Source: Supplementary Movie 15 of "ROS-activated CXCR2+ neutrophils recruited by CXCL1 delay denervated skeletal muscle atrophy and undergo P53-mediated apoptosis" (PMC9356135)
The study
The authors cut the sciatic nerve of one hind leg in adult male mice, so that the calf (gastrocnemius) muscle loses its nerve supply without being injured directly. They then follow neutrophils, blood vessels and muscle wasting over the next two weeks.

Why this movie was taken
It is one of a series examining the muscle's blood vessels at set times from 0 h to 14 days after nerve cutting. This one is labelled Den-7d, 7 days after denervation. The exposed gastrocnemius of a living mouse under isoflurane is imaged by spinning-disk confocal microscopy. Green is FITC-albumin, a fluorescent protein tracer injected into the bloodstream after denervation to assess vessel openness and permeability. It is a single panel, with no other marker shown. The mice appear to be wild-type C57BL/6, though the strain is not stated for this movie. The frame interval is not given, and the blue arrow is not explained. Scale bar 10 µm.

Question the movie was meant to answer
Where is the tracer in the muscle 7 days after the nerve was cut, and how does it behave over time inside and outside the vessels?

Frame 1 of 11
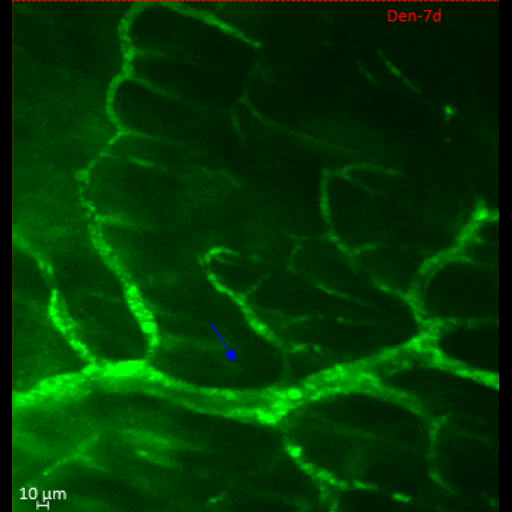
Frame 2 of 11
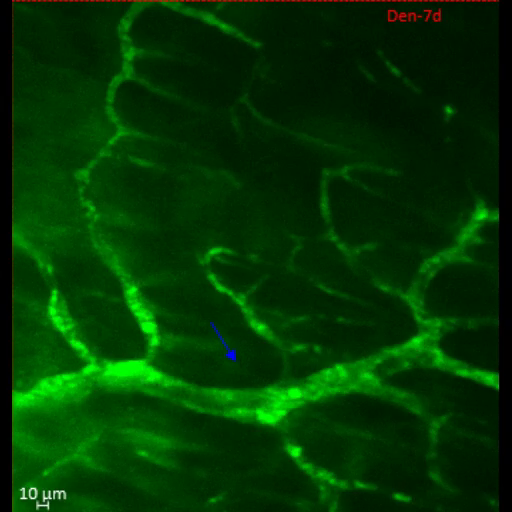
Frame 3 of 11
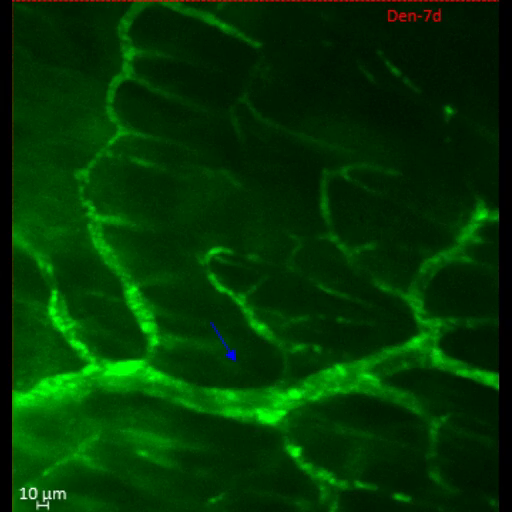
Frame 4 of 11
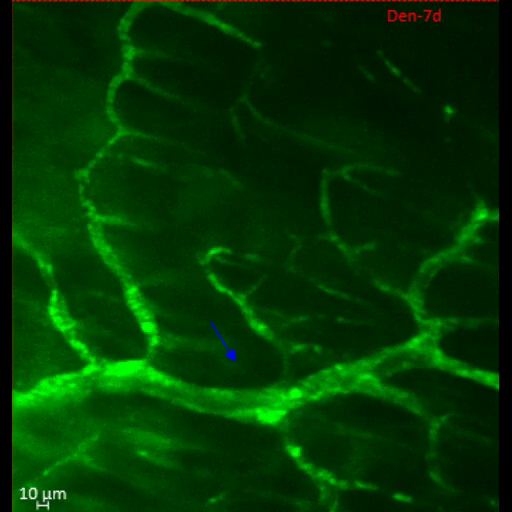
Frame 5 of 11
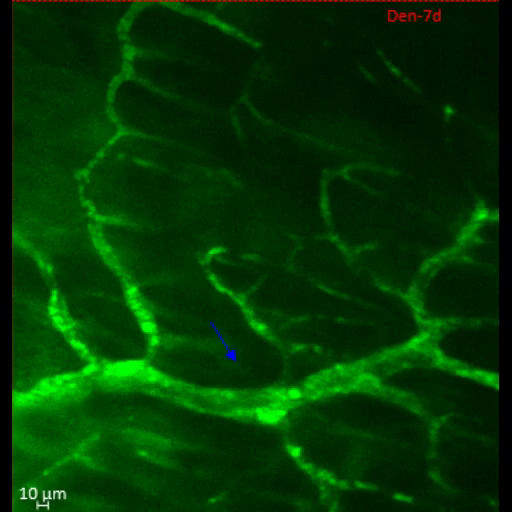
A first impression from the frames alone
Capillary contents move toward one branch but away from another branch of the same trunk. Seen: the gaps in the link and at the tip move toward the arrow-side branch, while the gap off the long side branch moves away from its junction. Inference: the arrow-side branch behaves as a collector and the long side branch, at least locally, as a feeder. If both truly join one venular trunk, a simple converging venous tree does not explain this. Local flow reversal, cross-flow between venules under low driving pressure, or an arteriole overlapping the trunk would. Reversed or wandering capillary flow would be a functional disturbance that a tracer-leak test misses.

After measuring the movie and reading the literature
Tiny vessels feed one branch, leave another
In one field of denervated mouse muscle, slow blood in two thin vessels creeps into one small branch while in a third it creeps out of another branch of the same larger vessel, which ordinary sluggish cross-connections could allow, and another film labelled six days earlier shows the same vessels.

Untested first: there is no arterial marker, no z-stack and no sham field, so vessel identity, depth connections and any denervation effect remain open.

Blood in the small vessels of this muscle creeps rather than streams, so dark gaps between stretches of tracer-filled plasma can be followed. All 3 motions the first reader named are there. A gap at the tip of the arrow-side branch moves into that branch, and gaps in the link move from the right-hand tributary into the same branch. A gap in a capillary off the long side branch moves outward, and fresh bright slugs appear at that junction and follow it. Drift is below a tenth of a pixel, brightness is stable, and no frame repeats. Speed is about 1-2.5 pixels, roughly 1-2 µm, per frame; the interval is unknown. Most of the 29 paths tested gave no direction.

The interpretation is only partly supported. Calling the arrow-side branch a collector is reasonable, although its own flow toward the trunk was not resolved. Calling the long side branch a feeder is doubtful. Movie 13 records the same vessels with 60 distinct frames. There the tip again drains into the arrow-side branch, while 1 dark body low in the long side branch travels toward the trunk. That fits a venule that drains into the trunk while losing a little blood through a thin side vessel. Cross-flow between neighbouring vessels was seen end to end in 1 vessel, the link; for the capillary off the side branch it is inferred, because its far end is out of focus. I give cross-flow between venules about 50%. Against it, one mid stretch of the side branch gives the opposite lag and most stretches give none. An arteriole lying on the trunk (about 25%) or a wandering upper segment (about 12%) remains possible. No tracked gap reversed.

A more important caveat came from the controls. Movie 13 is labelled Den-1d, yet it overlays on this Den-7d movie with correlation 0.72 (mirrored versions at most 0.04), down to individual bright bodies inside the vessels. The 1 d and 7 d albumin panels of Fig. 3 look alike in the same way. Methods assign mice to separate time points. Either the site was reimaged or one session bears two labels; I cannot decide. Nothing here should be read as a seven-day effect.

The paper states only that albumin flow was normal and did not leak; the passages read mention no direction. Slow and stopped capillaries in resting muscle are known (PMC8087980). The finding is real in one field but probably an ordinary feature of low-flow microcirculation.

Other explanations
(a) The long side branch is an arteriole, joining or overlying the trunk, and A is a normal feed capillary: about 25%. For: A is fed from it; arterioles and venules commonly alternate in muscle (established knowledge); a saturated patch (mean about 247 of 255) where the branch meets the trunk could hide a crossing; the upper branch leans away from the trunk (lag -1, p=0.19; p=0.18). Against: 1 body moving toward the trunk low in the same branch in movie 13.
(b) Flow in the upper side branch is reversed or wandering: about 12%. For: mixed lags along the branch. Against: 0 of the 3 tracked capillary motions reversed within movie 15; not tested over longer times.
(c) Capillary A only passes over or under the side branch: about 10%. No z-stack. Against: new slugs appear at the junction.
(d) Drift, focus, bleaching or duplicated frames: about 3%. Against: sub-pixel drift, steady brightness, all frames differ, opposite motions in different vessels at once.

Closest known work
Nearest opened: PMC8087980 (opened, passages): resting rat spinotrapezius; about 85% of capillaries carry continuous red-cell flow and those stopped for 10 s or more count as non-flowing. Same: slow or stopped capillaries in resting muscle. Left as new: only the direction pattern at two branches of one trunk in one field; nothing new about denervation.
PMC4605724 (opened, passages): rat cremaster venular network, venular flow falls substantially as arterial pressure is lowered. Same: low-pressure venular network. Differs: induced aggregation, speckle imaging; passages found no reversal.
PMC6048163 (opened, passages): intravital tool classing vessels by relative velocity, direction and morphology of red-cell flow. It is the method this claim needs; other setting; no reversal passage found.
PMC6345695 (not opened, abstract only): hamster muscle arteriolar networks and rhythmic diameter changes.
PMC7064932 (not opened, abstract only): capillary flow in rat EDL.
Venular cross-connections and direction changes in capillary networks are general physiology from memory, not tested here. No paper found in 5 searches maps capillary direction in denervated muscle.

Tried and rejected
Shift-correlation on 19 further paths: mostly no usable direction. Trunk direction: not resolvable in either movie (lag -2, p=0.67; lag -1, p=0.34). Capillary B: fluctuates but no direction (p=0.26; p=0.76). Link stub in movie 13: no direction (p=0.88), arrow-side branch none (p=0.39), left branch none (p=0.30). The same measure does find the visible tip and link gaps, so it works where there is contrast. Using movie 13 as an earlier-time control was rejected because it shows the same field. Other movies rejected as direction controls because the sampled frames show no comparable branch pair; movie 16 also contains many repeated frames (199 of 300 steps). First script failed on an import.

